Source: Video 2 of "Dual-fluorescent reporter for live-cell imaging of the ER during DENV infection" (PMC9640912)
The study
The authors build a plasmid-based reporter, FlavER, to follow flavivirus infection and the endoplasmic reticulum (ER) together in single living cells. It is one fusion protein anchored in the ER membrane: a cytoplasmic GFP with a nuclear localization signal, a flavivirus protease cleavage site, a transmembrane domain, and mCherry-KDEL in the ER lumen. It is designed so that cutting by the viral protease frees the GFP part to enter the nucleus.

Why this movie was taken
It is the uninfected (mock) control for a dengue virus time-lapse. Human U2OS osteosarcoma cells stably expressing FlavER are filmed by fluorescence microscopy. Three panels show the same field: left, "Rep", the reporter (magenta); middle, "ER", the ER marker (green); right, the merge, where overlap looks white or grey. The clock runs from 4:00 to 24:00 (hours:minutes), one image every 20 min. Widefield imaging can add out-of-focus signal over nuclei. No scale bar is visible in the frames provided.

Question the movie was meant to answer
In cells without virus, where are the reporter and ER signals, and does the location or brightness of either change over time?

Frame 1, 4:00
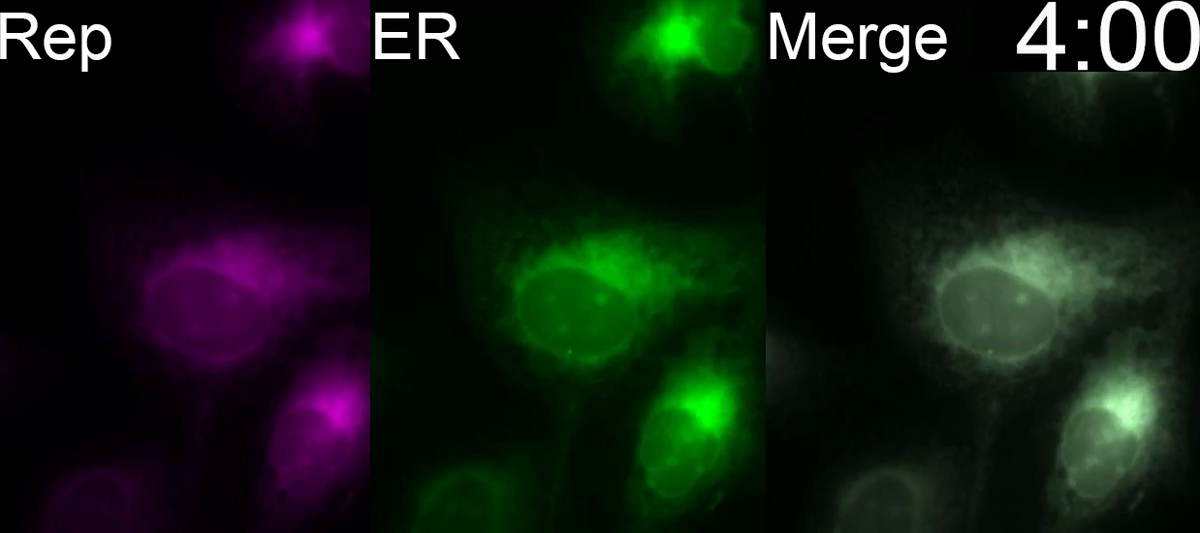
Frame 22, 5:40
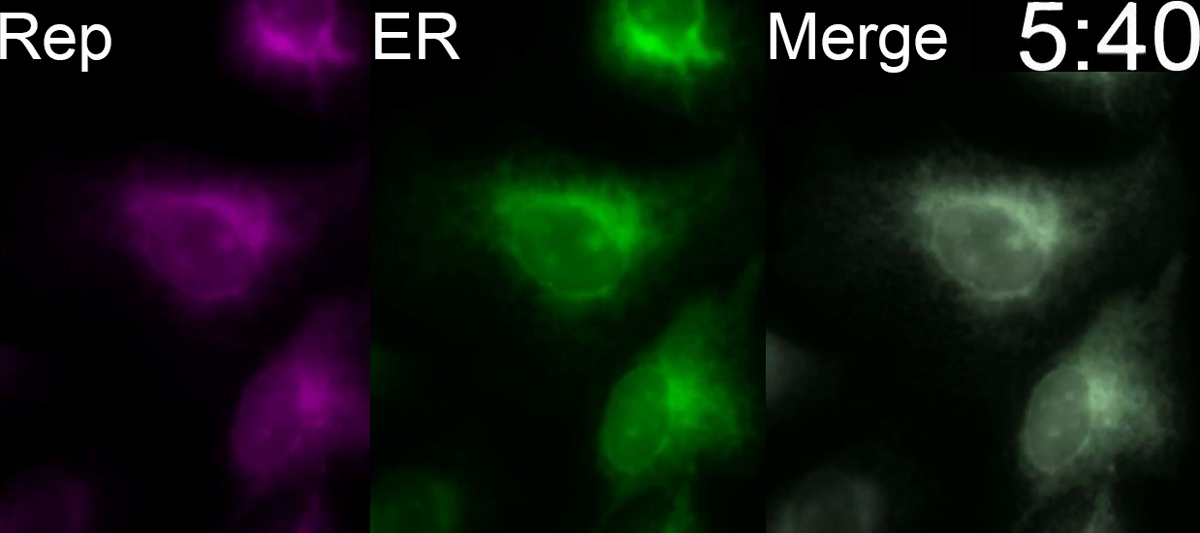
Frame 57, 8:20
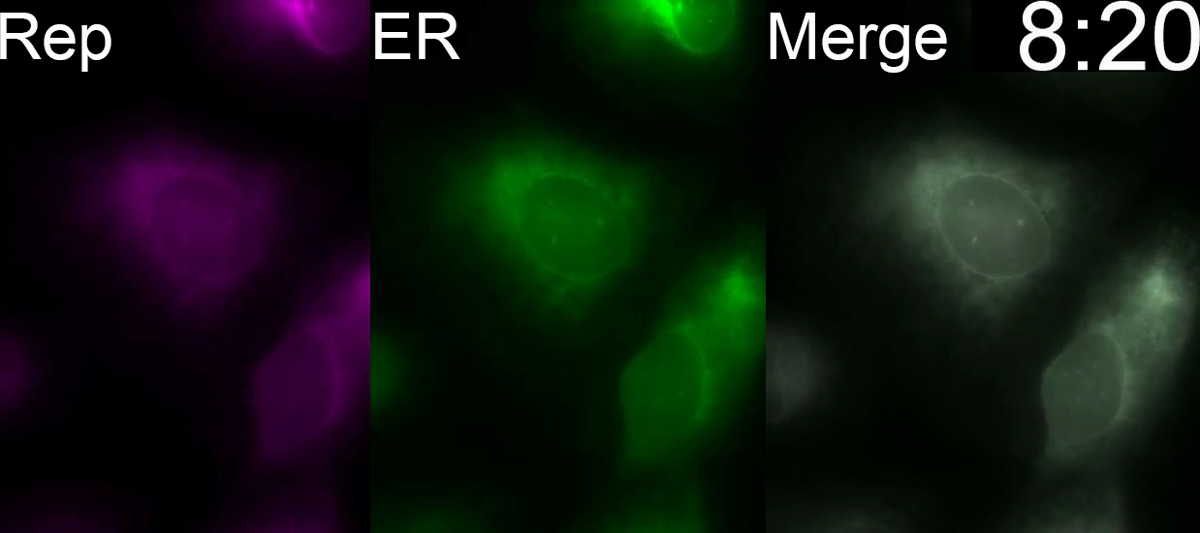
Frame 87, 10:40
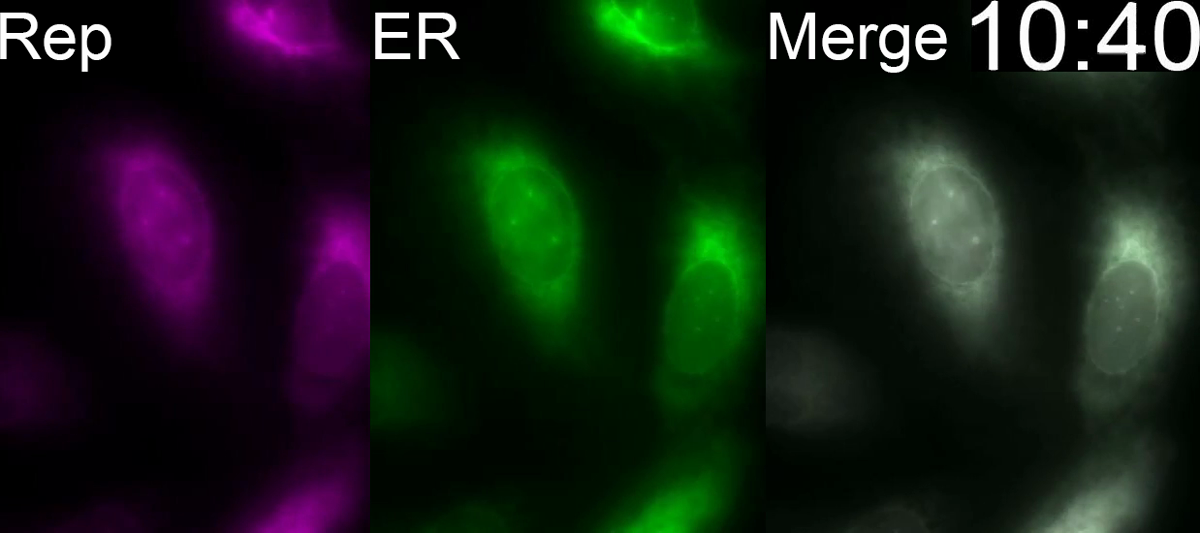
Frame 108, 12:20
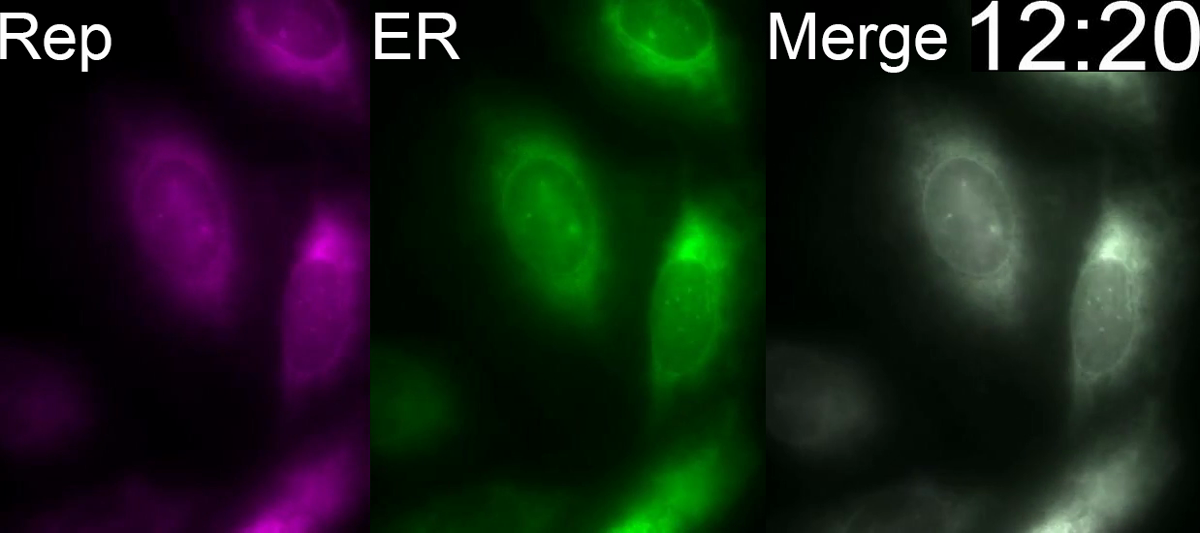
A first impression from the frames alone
The central nucleus appears to turn by roughly 50-60 degrees over about four hours, opposite in sense to its ER mass. Seen: the three intranuclear spots keep roughly the same spacing, but their triangle turns clockwise between about 7:20 and 11:20, then mostly holds with a small turn back by 24:00 (angles estimated by eye). The one-sided ER mass goes the other way, from the right shoulder of the nucleus at 4:00 over its top and to its left shoulder by 8:20-9:00. The notes record the ER shift and the fixed spot pattern but not the rotation. Known: nuclei can rotate in cultured cells, often through dynein and microtubules. Inference: the nucleus and the juxtanuclear ER/centrosome side may be re-aligned by opposing torques during repolarization, or the nucleus may turn under shear as the cell narrows. The outer nuclear membrane is continuous with the ER, so membrane would have to flow or remodel between a turning envelope and an ER mass moving past it. Nuclear elongation could account for part of the apparent angle.

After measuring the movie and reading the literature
Nucleus turns as its cell changes shape
In one uninfected human cell the whole nucleus turned about 68 degrees in roughly four hours while the cell drew out along a new axis and, for two to three of those hours, the membrane network piled beside the nucleus moved round the other way.

No label or inhibitor in these files can test cause, and the main result rests on one cell. A turn of this size was seen in 1 of 4 nuclei measured, and opposed ER motion in 1 of 1.

The first reader saw the central nucleus of an uninfected U2OS cell turn while the ER beside it went the other way. The turn is real. Three intranuclear spots can be followed through 61 distinct images, the first two by hand. Their triangle keeps its shape within a few pixels but turns clockwise by about 68 degrees between 7:20 and 11:00, then drifts back about 17.

The stated refutation was that shape change explains the angle. Separating stretch from rotation alters it by only two degrees. The nuclear rim, measured on different pixels, turns in step with the spots (r=0.99), so contents and envelope turned together. A third test was mixed: matching nuclear texture with the spots hidden agreed in six of ten windows and failed in four. Stage rotation is ruled out by the neighbouring nucleus.

The ER half holds only in part. The ER mass passed from upper right over the top to the left. From 4:40 to 7:20 the nucleus turned the same way, by 28 degrees, which the reader missed. From 7:20 the two were opposed; by 9:20 the ER had moved -45 degrees and the nucleus +43. The ER then lay at both ends of the nucleus. Steady opposing torques do not fit.

The simplest reading is that the nucleus lines up with its cell's new long axis. Cytoplasm outside the nucleus swung its axis from about 16 to 66-70 degrees in the same hours (r=0.95 from image 4 on). Against this, the axes disagreed by 45-60 degrees in the first three images, then converged from opposite sides, and the nucleus may run slightly ahead. Active, dynein-driven turning therefore stays open. That the ER mass marks where thick cytoplasm lies is inference.

The right-hand nucleus turned about 35 degrees the other way; two nuclei in the infected movie turned less.

The source paper does not report or plot the turn; Figure 7A shows only 4 h and 12 h of this field, and Figure 8 plots ER intensity. The nearest paper opened, PMC6373915, shows nuclear axis and Golgi position changing separately in fibroblasts. What is left is one well-measured case with ER in place of Golgi, and my literature search was limited.

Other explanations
1. Apparent rotation from nuclear stretch or shear: about 3%. Affine-corrected rotation differs by only 2 degrees.
2. Spot swaps or other spots coming into focus: about 2%. Against: continuous tracks of a scalene triangle and an independent rim axis. For: the 4 of 10 failed texture windows.
3. Tilt out of plane adds to the angle: about 10% that it matters. Residuals of 2-3 px and 12% narrowing allow some; tilt alone cannot make a 68 degree in-plane turn. Around 7:20 the ER blurs while rim and spots stay sharp, so focus or cell height changed then.
4. Stage or camera rotation: excluded; the neighbouring nucleus does not turn along (101, 104 and 98 degrees at 7:00, 8:00 and 11:00).
5. Active dynein/microtubule turning independent of cell shape: about 20%. Not tested. The early mismatch and slight nuclear lead leave room for it.
6. Opposing torques that re-align nucleus with the ER/centrosome side: about 5%. Against: same direction 4:40-7:20, and the ER ends at both poles. Centrosome not labelled.
7. ER sliding round the envelope versus being redistributed: cannot tell. The ring plot shows gradual movement to about 7:20, then loss on the right and gain on the left.

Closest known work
Nearest: PMC6373915 (opened in passages): in mouse fibroblasts on a surface that becomes wrinkled, nuclear long axes realign within 8 h, while Golgi position relative to the nucleus is set first; both need ROCK. Same: nuclear axis and a juxtanuclear organelle change separately. Differs: population ellipse axes, Golgi not ER, imposed substrate. Left as new: one cell in which internal spots prove whole-body rotation, with an ER mass moving the other way for 2-3 h.
PMC7195445 (opened): ER is biased to the front of polarised cells and is proposed to give the envelope its polarity; no rotation in the passages read.
PMC9120458 (opened): perinuclear ER accumulates during nuclear positioning; translation, not rotation.
PMC3972233 (opened): glioma nuclei; the U87 nucleus does not rotate during oscillation; cites Levy and Holzbaur 2008, "Dynein drives nuclear rotation during forward progression of motile fibroblasts" and Gerashchenko 2009, "Dynein is a motor for nuclear rotation while vimentin IFs is a brake". PMC2819424 (Levy and Holzbaur) could not be opened, so both are known by title only.
PMC6237597 (not opened, abstract only): nuclear rotation in Caco-2 cells.

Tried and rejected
Unguided spot detection was too cluttered. Automatic tracking failed at images 0-1, replaced by refined hand positions. Rim fits failed at images 36, 52, 54-56 and were excluded. Spot-masked texture matching failed in 4 of 10 windows. Automatic spot pairing in Video 1 was unreliable, so rim axis was used. Steady opposite coupling of ER and nucleus was not supported: same direction first, opposite later. The cell-axis correlation holds only from image 4 on.

